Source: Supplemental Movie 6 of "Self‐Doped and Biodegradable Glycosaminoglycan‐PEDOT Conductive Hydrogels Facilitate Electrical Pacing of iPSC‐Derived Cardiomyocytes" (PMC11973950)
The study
The authors make injectable hydrogels from heparin or other glycosaminoglycans carrying side chains of the conductive polymer PEDOT, and test how human iPSC-derived cardiomyocytes behave on them with and without electrical stimulation.

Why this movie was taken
It is the unstimulated baseline for the control hydrogel, HepK (heparin without PEDOT), in the horizontal device, where two parallel platinum wires 3 mm apart lie within the gel. No voltage is applied. The cells are a monolayer of cardiomyocytes from the GCaMP-WTC-11 human iPSC line, seeded on top of the gel and kept in Tyrode buffer at 37 °C and 5% CO2. Green is the calcium reporter, brighter when calcium rises. Single panel, widefield fluorescence. The methods give 60 s per recording; no clock, frame interval or scale bar is given for this file, and many of its frames are repeats. Video identity follows the caption number; the frames carry no label.

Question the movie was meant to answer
Without stimulation, does calcium change in the cells on this hydrogel, how often, and how is any change distributed across the field?

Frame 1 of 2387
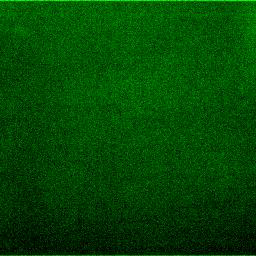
The cells here are human iPSC-derived cardiomyocytes, seeded as a monolayer on a heparin gel that lacks PEDOT, with GCaMP reporting their cytosolic calcium. In such cells, which are typically immature, spontaneous depolarisation opens L-type calcium channels, and the entering calcium triggers further release from the sarcoplasmic reticulum through ryanodine receptors. Calcium binds troponin to drive contraction, then SERCA and the sodium-calcium exchanger clear it. Where gap junctions couple neighbours, the action potential spreads and a whole sheet can flash almost together; where coupling is poor, cells or clusters fire on their own. The platinum wires are unpowered, so any rhythm must come from the cells themselves, giving the baseline against which pacing and PEDOT gels can be judged.

At this moment the monolayer gives a dim, diffuse GCaMP signal with no resolvable cell borders and no sharply bright cell or cluster. That would fit cells resting at low diastolic calcium, but one frame cannot separate rest from a weak, field-wide transient. The broad fall-off toward one side and the slightly brighter patch at one margin could reflect uneven illumination, focus or cell density as easily as calcium, so only change over time will show whether these cells are active.

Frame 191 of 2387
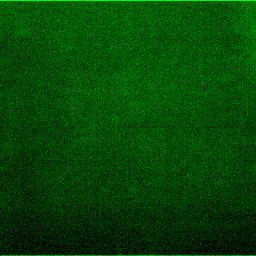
The cardiomyocytes are spontaneously active: between two quiet stretches they fired one beat made of two calcium rises. GCaMP was at rest at frame 41, peaked at 49, fell to about half by 61, peaked again at 69 and was back near rest by 93. A recording of this same field paced at a nominal 1 Hz repeats every 40 frames, which supports a 60 s file, so the peaks lie about 0.5 s apart and the whole beat lasted about 1.2 s. With the wires unpowered, a self-generated action potential probably triggered calcium entry and store release. The second rise came before SERCA and the exchanger had finished clearing the first, so it could be a second action potential, an early afterdepolarisation or a second store release.

The central cluster with its small bright foci, the two corner patches and weaker patches elsewhere brightened together in both rises, which suggests coupled cells sharing one beat. The margin between the bright corners rose an estimated 20 ms before the cluster and the field edge beside the lower patch about 10 ms after, so excitation may enter from that margin, although this is finer than the 0.1 s sampling. Dim areas between the patches may hold fewer cells, non-myocytes, weakly expressing cells or cells out of focus.

The first frame therefore showed diastole, and its brighter margin probably marks reporter-rich cells, since that region flashes strongly. No second beat follows by frame 191.

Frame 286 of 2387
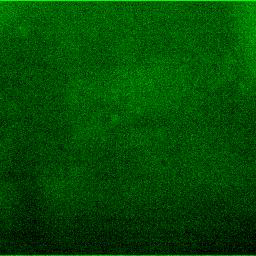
The cardiomyocytes fired a second spontaneous beat, again with two calcium rises, and have almost finished clearing it. GCaMP was at rest at frame 241, peaked at 249, fell to about 46% of that rise by 261, peaked slightly higher at 269 and was nearly down by 286. Such a faithful repeat makes a chance second release unlikely. When this same field is paced, each beat has one peak, so the doublet is not fixed in the cells or the reporter and probably belongs to how spontaneous beats are launched or repolarise.

The two beats began 200 frames apart, about 5.0 s or 12 per minute if the file spans 60 s. Such a slow rhythm probably reflects slow diastolic depolarisation in a few self-firing cells.

The same central cluster and corner patches lit in both rises, supporting shared excitation through gap junctions, although simultaneous firing alone cannot prove coupling. The margin between the bright corners again led by about 20 ms. The rounded areas between the patches showed only about a fifth of the cluster's rise, in step with it and possibly stray light, so they more likely lack responsive, reporter-bearing myocytes than merely skipped one beat.

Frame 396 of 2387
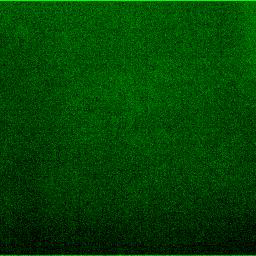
The cardiomyocytes finished clearing their second calcium transient and then stayed in diastole. The faint GCaMP tail in the corner patch and central cluster was gone by frame 304, and no region rose above frame-to-frame flicker through frame 396, a quiet stretch of about 2.3 s if the file spans 60 s. SERCA and the sodium-calcium exchanger have probably returned cytosolic calcium to its resting level, while the store refills and any self-firing cells drift slowly toward threshold.

This silence supports the slow rhythm. No beat fell midway between the first two, and none came halfway into this interval, near frame 346. With an interval of 200 frames, the next would be due near frame 446.

No cluster fired alone during the pause, which fits a shared trigger better than independently beating patches, although weak single-cell activity could be lost in the noise.

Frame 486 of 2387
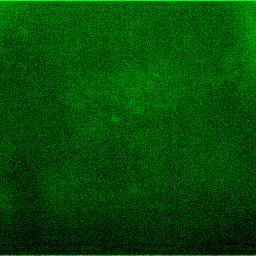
The cardiomyocytes fired their third spontaneous beat exactly when the slow rhythm predicted, and again calcium rose twice. GCaMP was at rest at frame 441, peaked at 449, dipped at 461, peaked again at 469 and was almost down by 486. This beat began 200 frames after the second, about 5.0 s if the file spans 60 s, which supports a regular self-generated pacemaker.

The dip is a shared fall by about half in the central cluster, corner patches and lower patches together. The foci stay in place and keep their pattern through it, so cells moving out of focus during contraction are an unlikely cause. The regions rose within a few tens of milliseconds of one another, the margin between the bright corners slightly first in both rises, as expected if one source excites coupled cells twice.

After the second peak the signal fell to a tenth in about 0.45 s in every region, probably through SERCA and the exchanger. The lingering glow in one corner and a small central focus therefore mostly means that these regions started brighter.

The same rounded areas stayed dim for a third beat, strengthening the view that they lack responsive, reporter-bearing myocytes.

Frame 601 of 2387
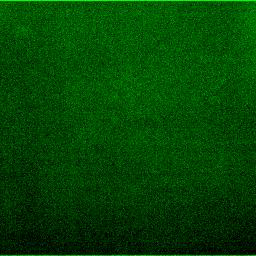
The cardiomyocytes finished clearing their third calcium transient and then rested. The residual GCaMP signal in the corner patch and central focus was gone by frame 505, within about 0.5 s of frame 486 if the file spans 60 s. Even the slowest visible regions therefore returned to baseline soon after the rest, probably as SERCA refilled the store and the exchanger expelled calcium.

No region then rose above flicker through frame 601, about 2.4 s of diastole. The cells were sampled often enough that a beat as long as the earlier ones should have shown, so this second long pause strengthens the slow rhythm of about 12 per minute and argues against extra beats or patches firing alone. The next beat would be due near frame 650.

One small spot near a corner stays faintly visible throughout the pause, so it more likely marks a reporter-rich or autofluorescent cell than calcium release.

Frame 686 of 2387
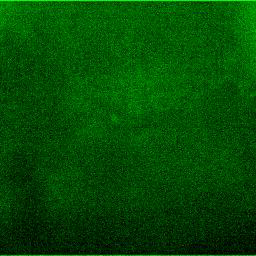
The cardiomyocytes fired their fourth spontaneous beat on schedule, as a doublet like the others. GCaMP was at rest at frame 641, peaked at 649, dipped at 661, peaked again at 669 and was mostly down by 686. The four beats began almost exactly 200 frames apart, or 5.0 s if the file spans 60 s. Such regularity favours one dominant self-firing site, probably driving its neighbours through gap junctions, over several competing ones.

The central cluster, corner patches and lower patches again rose together in both halves of the doublet, so the same cells were recruited twice with no obvious failure. The second rise is, if anything, slightly higher because it starts from calcium that has not been cleared. Most of the signal then fell within about 0.4 s, consistent with SERCA and exchanger clearance, leaving the familiar faint glow in a corner and a central focus.

Beside the bright corner, active cells end at an abrupt border with an area that stayed dim again. That border probably marks a gap or a patch of non-responsive cells, since a brief conduction failure would not recur so exactly; the area stays dim when this field is paced too. The margin between the bright corners again leads by about 20 ms.

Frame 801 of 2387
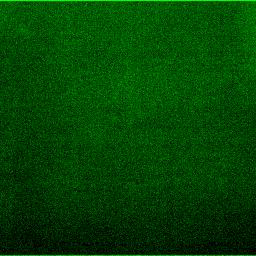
The cardiomyocytes cleared the last of their fourth calcium transient and settled into a third well-sampled diastolic pause. The shared GCaMP glow was essentially gone by frame 705, about 0.5 s after frame 686 if the file spans 60 s. The field then stayed near rest through frame 801, roughly 2.4 s with no shared beat.

One cell-sized spot at the edge of the central cluster fired on its own schedule. Its calcium rose out of the beat's tail from about frame 690, peaked near 717, when the neighbours were at rest, and faded by about 797, some 2.7 s in all. That is several times slower than the shared transient, and no neighbour followed. It is probably a poorly coupled myocyte with a slow store release, or a non-myocyte with its own calcium signalling.

Elsewhere the signal falls back to a similar dim level after each beat, so calcium removal, probably by SERCA and the exchanger, keeps pace with entry and release, with no visible build-up. The small spot near the other corner persists unchanged, as in the earlier pause. The next beat would be due near frame 846.

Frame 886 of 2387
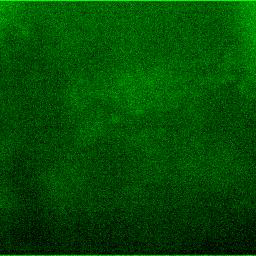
The cardiomyocytes fired their fifth spontaneous beat, again close to when it was due and again as a doublet. GCaMP was at rest at frame 841, peaked at 853, dipped at 861, peaked again at 869–873 and was mostly down by 886. The four intervals so far are 200–201 frames, or 5.0 s each (12 per minute) if the file spans 60 s. Such steadiness, with the wires unpowered, keeps favouring one dominant self-firing site.

The same regions rose together in both halves, with no visible dropout. Near the peaks, a narrow band of active cells follows the edge of the dim area and links the central cluster to the bright corner patch. Excitation could pass through gap junctions along that band, around the unresponsive area. The margin between the bright corners led the cluster by roughly 12 ms, less than before and well below the frame spacing, so direction is only suggested.

The faint glow at frame 886 is again the late tail of clearance. The corner patches saturate near the peaks, so their peak calcium cannot be compared between beats.

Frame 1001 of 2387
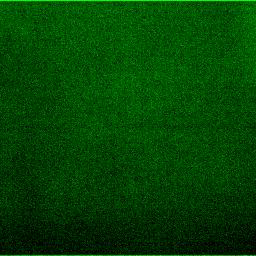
The cardiomyocytes cleared the rest of their fifth calcium transient and entered a fourth well-sampled diastolic pause. Most of the shared GCaMP glow was gone by frame 905, about 0.5 s after frame 886 if the file spans 60 s, and no shared beat followed through frame 1001, about 2.4 s later. Clearance, probably by SERCA and the exchanger, has therefore taken a similar time after each beat, with no visible sign of slowing or calcium build-up.

The single cell at the edge of the central cluster fired again by itself. It stayed bright above its neighbours from about frame 890 to 915, when they were reaching rest, and faded by about 941. It fired after this beat and the last but not in the first three pauses, so its activity follows some beats without being tied to all of them. No neighbour was recruited, which suggests weak coupling.

The small spot near the other corner again persists through rest, as expected of a reporter-rich or autofluorescent cell. If the pacemaker holds its rhythm, the next beat is due near frame 1048.

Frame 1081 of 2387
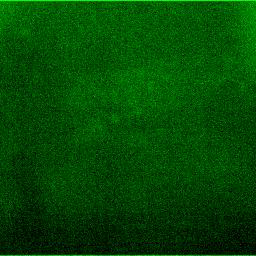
The cardiomyocytes fired their sixth spontaneous beat, slightly ahead of time. GCaMP was at rest at frame 1037, peaked at 1045, dipped at 1053–1057, peaked again at 1065 and was mostly down by 1081. This beat began 194 frames after the fifth, or 4.8 s if the file spans 60 s, against 200–201 before. The shortening is small but larger than the scatter among the earlier intervals, so the self-firing cells probably reached threshold sooner this time.

The central cluster, both bright corners and the lower patches again rose together in both halves of the doublet, and the dim area beside one corner again stayed nearly flat, so recruitment did not change with the earlier beat. The central foci look weaker near frame 1054 because that sample falls in the dip, when calcium was about half-way down in every active region at once. They do not shift, so this is a real pause between two calcium rises rather than contraction moving cells out of focus. Most of the final fall took about 0.4 s, consistent with rapid clearance.

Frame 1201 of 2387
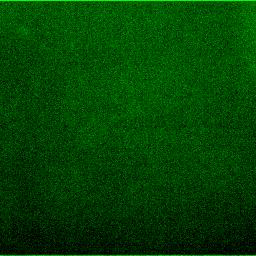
The cardiomyocytes cleared the tail of their sixth calcium transient and returned to diastole. The GCaMP glow in the central foci and both corners had gone by frame 1101, about 0.5 s after frame 1081 if the file spans 60 s, and no shared beat appeared through frame 1201, about 2.5 s later. Clearance after this slightly early beat was therefore no slower than before, so SERCA and the exchanger probably still keep pace, with no visible calcium build-up.

The bright corner's margin looks slightly stronger at frame 1201, but only by about 2% of its rise in a beat, and the central cluster does not rise with it. It cannot be called either the start of a wave or a patch firing alone. The single cell that fired alone in the previous two pauses stayed quiet in this one.

The pause does not yet show whether the rhythm has really quickened. A repeat of the shorter interval would bring the next beat near frame 1235, and the earlier 200-frame spacing near frame 1241.

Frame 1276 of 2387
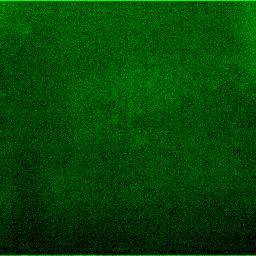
The cardiomyocytes fired their seventh spontaneous beat, and its timing confirms a small quickening. GCaMP was at rest at frame 1229, peaked at 1241, dipped at 1249, peaked again at 1257 and was nearly down by 1276. This beat followed the sixth by 193 frames, matching the 194-frame interval before it, whereas the first four intervals were 200–201. The pacemaker has therefore moved from about 5.0 s to 4.8 s per beat if the file spans 60 s, perhaps through slightly faster diastolic depolarisation.

The same clusters rose together and the same dim areas stayed nearly flat, so recruitment is unchanged.

GCaMP fell in all active regions at frame 1251, then recovered by 1263, because the beat again has two calcium rises about half a second apart. The central foci stay sharp and in place, so defocus from contraction is unlikely, and every beat so far shows the same dip. A paired action potential, an early afterdepolarisation or a second store release remain possible. Both rises spread in the same order, which fits one source firing twice. Clearance can be timed from the second peak: it took about 0.45 s to fall to a tenth, much as in the earlier beats.

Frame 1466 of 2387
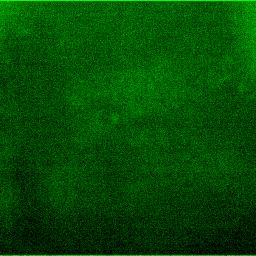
The cardiomyocytes finished their seventh transient, rested and fired an eighth spontaneous beat, now almost cleared. The field was back at rest by about frame 1281 and stayed there through 1421, a pause of 3.5 s if the file spans 60 s. Calcium then started up at frame 1425, peaked at 1433, fell to less than half by 1441, peaked again at 1449 and was mostly down by 1466, so this beat too is a doublet. Its final fall took about 0.4 s, consistent with SERCA and exchanger clearance.

This beat followed the seventh by 193 frames (4.8 s), like the two intervals before it. The pacemaker therefore seems to have settled at a slightly faster, again very regular rhythm of about 12.4 per minute.

The same clusters responded together. Active cells flank the dim area on both sides, so excitation could pass around this probable gap or unresponsive patch, though its route remains unseen.

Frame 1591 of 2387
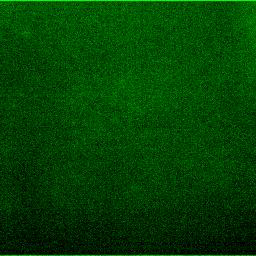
The cardiomyocytes cleared the tail of their eighth calcium transient and have since rested in diastole. The shared GCaMP glow in the central cluster, corners and lower patches was essentially gone by frame 1487, about 0.5 s after frame 1466 if the file spans 60 s, and no shared beat followed through frame 1591, roughly 2.6 s later. After eight beats the cells still return to a similar dim level, so SERCA and the sodium-calcium exchanger probably still balance calcium entry and release, with no visible build-up.

The single cell at the edge of the central cluster fired alone again. Its calcium began to rise near frame 1477, peaked near 1513, well over a second after the shared beat, and faded over the next 1–2 s. This time most of its rise is clear of the beat's tail, so it is a separate release and not merely slow clearance. Its neighbours did not follow, so the cell probably couples poorly to them or is not a myocyte. The bright corner's faint margin stays within flicker.

The last three intervals were 193–194 frames, which puts the next beat near frame 1620.

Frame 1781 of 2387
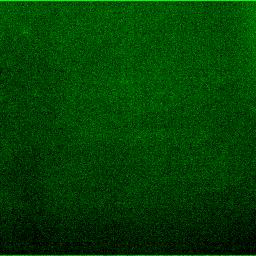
The cardiomyocytes fired their ninth spontaneous beat within the predicted window, then rested again. GCaMP was at rest at frame 1613, peaked at 1625, dipped at 1633, peaked again at 1645, was mostly down by 1657 and back to baseline by about 1669. The beat began 193 frames after the eighth, so the last four intervals all lie within one frame of 193, or 4.8 s (12.4 per minute) if the file spans 60 s. The doublet is as constant as the rhythm: its two peaks stay about half a second apart.

The central cluster, both bright corners and the lower patches were active in both rises, and the sharply bordered dim areas again showed only a faint rise in step, so recruitment shows no dropout. At frame 1654 the corner and one central focus still stand out, as in earlier beats, mostly because they began brighter, since their fractional decay is close to that of their neighbours.

No shared beat followed through frame 1781, about 2.8 s of diastole, and the field returned to its usual dim level. SERCA and the exchanger therefore probably still balance entry and release. The next beat is due near frame 1813.

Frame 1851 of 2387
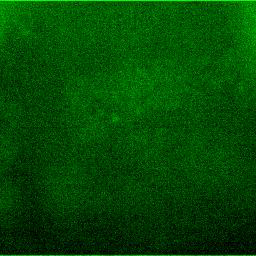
The cardiomyocytes fired their tenth spontaneous beat, close to its due time, and have nearly cleared it. GCaMP was at rest at frame 1805, peaked at 1817, fell to about 45% of that rise by 1825, peaked again at 1833 and was close to baseline at 1851. The beat began 191 frames after the ninth, about 4.8 s if the file spans 60 s, so the unpowered cells keep their slow rhythm with, at most, a slight further quickening.

The central cluster, both bright corners and the lower patches all rose within a few tens of milliseconds, the margin between the corners first by about 20 ms. The fall after frame 1817 did not merely pause: calcium rose a second time across the whole field, to at least the first height, before the final fall of about 0.4 s. A new calcium entry or release is needed for that, through a second action potential, an afterdepolarisation or the store.

The sharply bordered dim areas stayed nearly flat again, and one central focus is still glowing. The next beat is due near frame 2001.

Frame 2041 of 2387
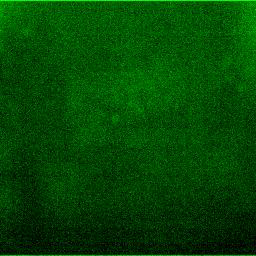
The cardiomyocytes rested, fired their eleventh spontaneous beat and have cleared most of it. GCaMP was back to baseline by about frame 1857, stayed there through 1997, peaked at 2005, dipped at 2017, peaked again at 2025 and was mostly down by 2041. The beat began 191 frames after the tenth, or 4.8 s (12.6 per minute) if the file spans 60 s. The intervals have drifted down from 200 to 194 and now 191 frames, so the self-generated rhythm is quickening slightly. A steady inward current probably brings the pacemaker cells to threshold each time; in stem-cell-derived myocytes sodium-calcium exchange is required for this and HCN current modulates it [PMC6042741].

The central cluster, both bright corners and the lower patches responded again in both rises, while the bordered dim areas rose only faintly with them. In diastole active and dim areas look much alike, so resting signal cannot tell missing myocytes from reporter-poor or unresponsive ones.

A corner, some central foci and a spot at the dim area's edge still glow, the familiar late tail of clearance. The next beat is due near frame 2193.

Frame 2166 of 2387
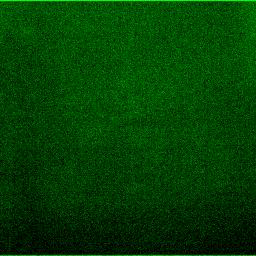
The cardiomyocytes cleared the tail of their eleventh calcium transient and have since rested in diastole. The shared GCaMP glow in the corners, the lower patches and most of the central cluster was gone by frame 2062, about 0.5 s after frame 2041 if the file spans 60 s. No shared beat followed through frame 2166, another 2.6 s or so. Removal, probably by SERCA and the exchanger, still keeps pace with entry and release, with no visible build-up.

The single cell at the edge of the central cluster fired by itself again: it was already bright by frame 2049, peaked near 2065 and faded by about 2113, while its neighbours rested. It has now done so after the fourth, fifth, eighth and eleventh beats, each time for well over a second. The same cell also shows slow, irregular transients out of step with a paced recording of this field. It therefore probably has its own calcium release and poor coupling, whether myocyte or not, and it started no wave. The spot near the other corner varies in strength without recruiting neighbours, so it is not a beat.

The quiet through frame 2166 is consistent with the twelfth beat being due near frame 2193.

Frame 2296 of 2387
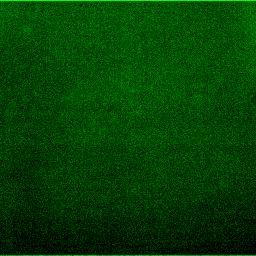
The cardiomyocytes fired their twelfth spontaneous beat a little early, then returned to diastole. GCaMP was at rest at frame 2181, peaked at 2189, dipped at 2201, peaked again at 2209 and was at baseline by about 2233. The two similarly bright samples are therefore the two rises of another doublet, with calcium falling by half between them. After the second, about 0.45 s sufficed to clear nine-tenths of the signal, probably through SERCA and the exchanger.

This interval was 184 frames, or 4.6 s if the file spans 60 s, the shortest so far, against 191 for the two before it and 200 at the start. The pacemaker is therefore quickening in small steps, to about 13 beats per minute.

The central cluster, both bright corners and the lower patches all responded again, while the bordered dim areas rose only faintly, so recruitment is unchanged. No shared beat followed through 2296, and the single cell that sometimes fires alone stayed quiet. At the latest interval the next beat is due near frame 2369, just before the recording ends.

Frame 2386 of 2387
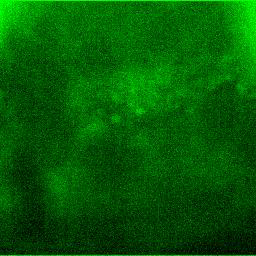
The cardiomyocytes fired their thirteenth spontaneous beat when it was due, and the recording ends as its second calcium rise begins. GCaMP was at rest through frame 2361, peaked at 2373, fell to about half by 2381 and had turned upward again at the final sampled frame, 2385, in the central cluster, corners and lower patches alike. The cells are therefore not simply clearing calcium at the end; the second half of the doublet has started, as in all twelve beats before.

This interval was 183 frames, like the 184 before it, against 200 in the first four beats. Gradual quickening is therefore clear, from about 5.0 to 4.6 s per beat if the file spans 60 s, perhaps from faster diastolic depolarisation. On average the cells beat every 4.8 s, or 12.4 times per minute.

Without stimulation, then, calcium rises as shared, field-wide double beats in the same clusters, while the bordered dim areas rise only faintly. Such recurrence favours coupling around one dominant pacemaker. The margin between the bright corners led the cluster by 10–25 ms in every beat, so the source probably lies on that side, though this is finer than the frame spacing.

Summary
The cardiomyocytes beat spontaneously on the PEDOT-free heparin gel, with the wires unpowered. Self-firing cells probably reach threshold through slow diastolic depolarisation, and excitation probably spreads through gap junctions. Channel entry and store release then raise calcium, and SERCA and the exchanger clear it. These molecular steps are known from other work; GCaMP shows only the calcium.

There are 13 shared beats, with onsets from about frame 45 (1.1 s) to 2368 (59.5 s), and no extra shared beats. A recording of the same field paced at a nominal 1 Hz repeats every 40 frames, which supports the 60 s duration. Each beat is a doublet: calcium peaks, falls to about half, and peaks again about 0.46 s later in all active regions. It then falls to a tenth within about 0.45 s. The last doublet is cut off as its second rise begins.

The rhythm quickens in small steps, from 200 frames (5.0 s) in the first four intervals through 194–191 to 184–183 (4.6 s). The resting signal declines by about 10%, in dim areas too, probably from bleaching, while the beats keep their height.

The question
Yes: calcium changes repeatedly without stimulation, in 13 field-wide double beats 4.8 s apart on average (12.4 per minute). That is slow compared with about 41 per minute in control iPSC-derived myocytes of another study [PMC3433449]. Counting each calcium rise separately gives 25 full peaks and the start of a 26th.

The central cluster, both corners and lower patches respond together, while bordered areas show about a fifth of the cluster's rise, possibly stray light. The margin between the bright corners leads the cluster by about 18 ms and the field edge beside the lower patch trails by about 14 ms, in every beat and in both rises. In the paced recording that margin lags instead, so a fixed camera effect is unlikely. The source probably lies toward that margin, but the delays are below the 0.1 s sampling and there is no scale bar, so conduction speed remains unknown. Shared timing supports coupling without proving it.

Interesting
1. Every spontaneous beat is a doublet, yet the same field paced shows single peaks. The foci do not move during the dip and no camera frames are repeated or disordered, so contraction or frame handling is unlikely. Paired action potentials, an early afterdepolarisation or a second store release could each do this. Early afterdepolarisations are known in iPSC-derived myocytes carrying a ryanodine receptor mutation [PMC3433449]. Both rises spread in the same order, which fits one source acting twice. Confidence is high in the pattern, low in the cause. Voltage imaging with ryanodine or an L-type blocker would test it.

2. The interval shortens by about 9%. Pacemaker cells may be depolarising faster through warming, light exposure or changing HCN or exchanger current. Confidence is high in the shortening, low in the cause. Longer recordings, varied illumination and ivabradine would help.

3. One cell at the edge of the central cluster fires alone after the fourth, fifth, eighth and eleventh beats, with transients lasting well over a second, and does so out of step in the paced recording too. It may be a poorly coupled myocyte or a non-myocyte. Confidence is high that it is active, low about identity.

4. The same bordered areas stay dim at every beat, and beside the bright corner when paced, while active cells flank them. They may be gaps, non-myocytes, uncoupled myocytes or reporter-poor ones, since calcium reporters can be silenced during cardiac differentiation [PMC7401084]. Troponin, connexin-43 and nuclear staining, with a calcium dye, would distinguish these.

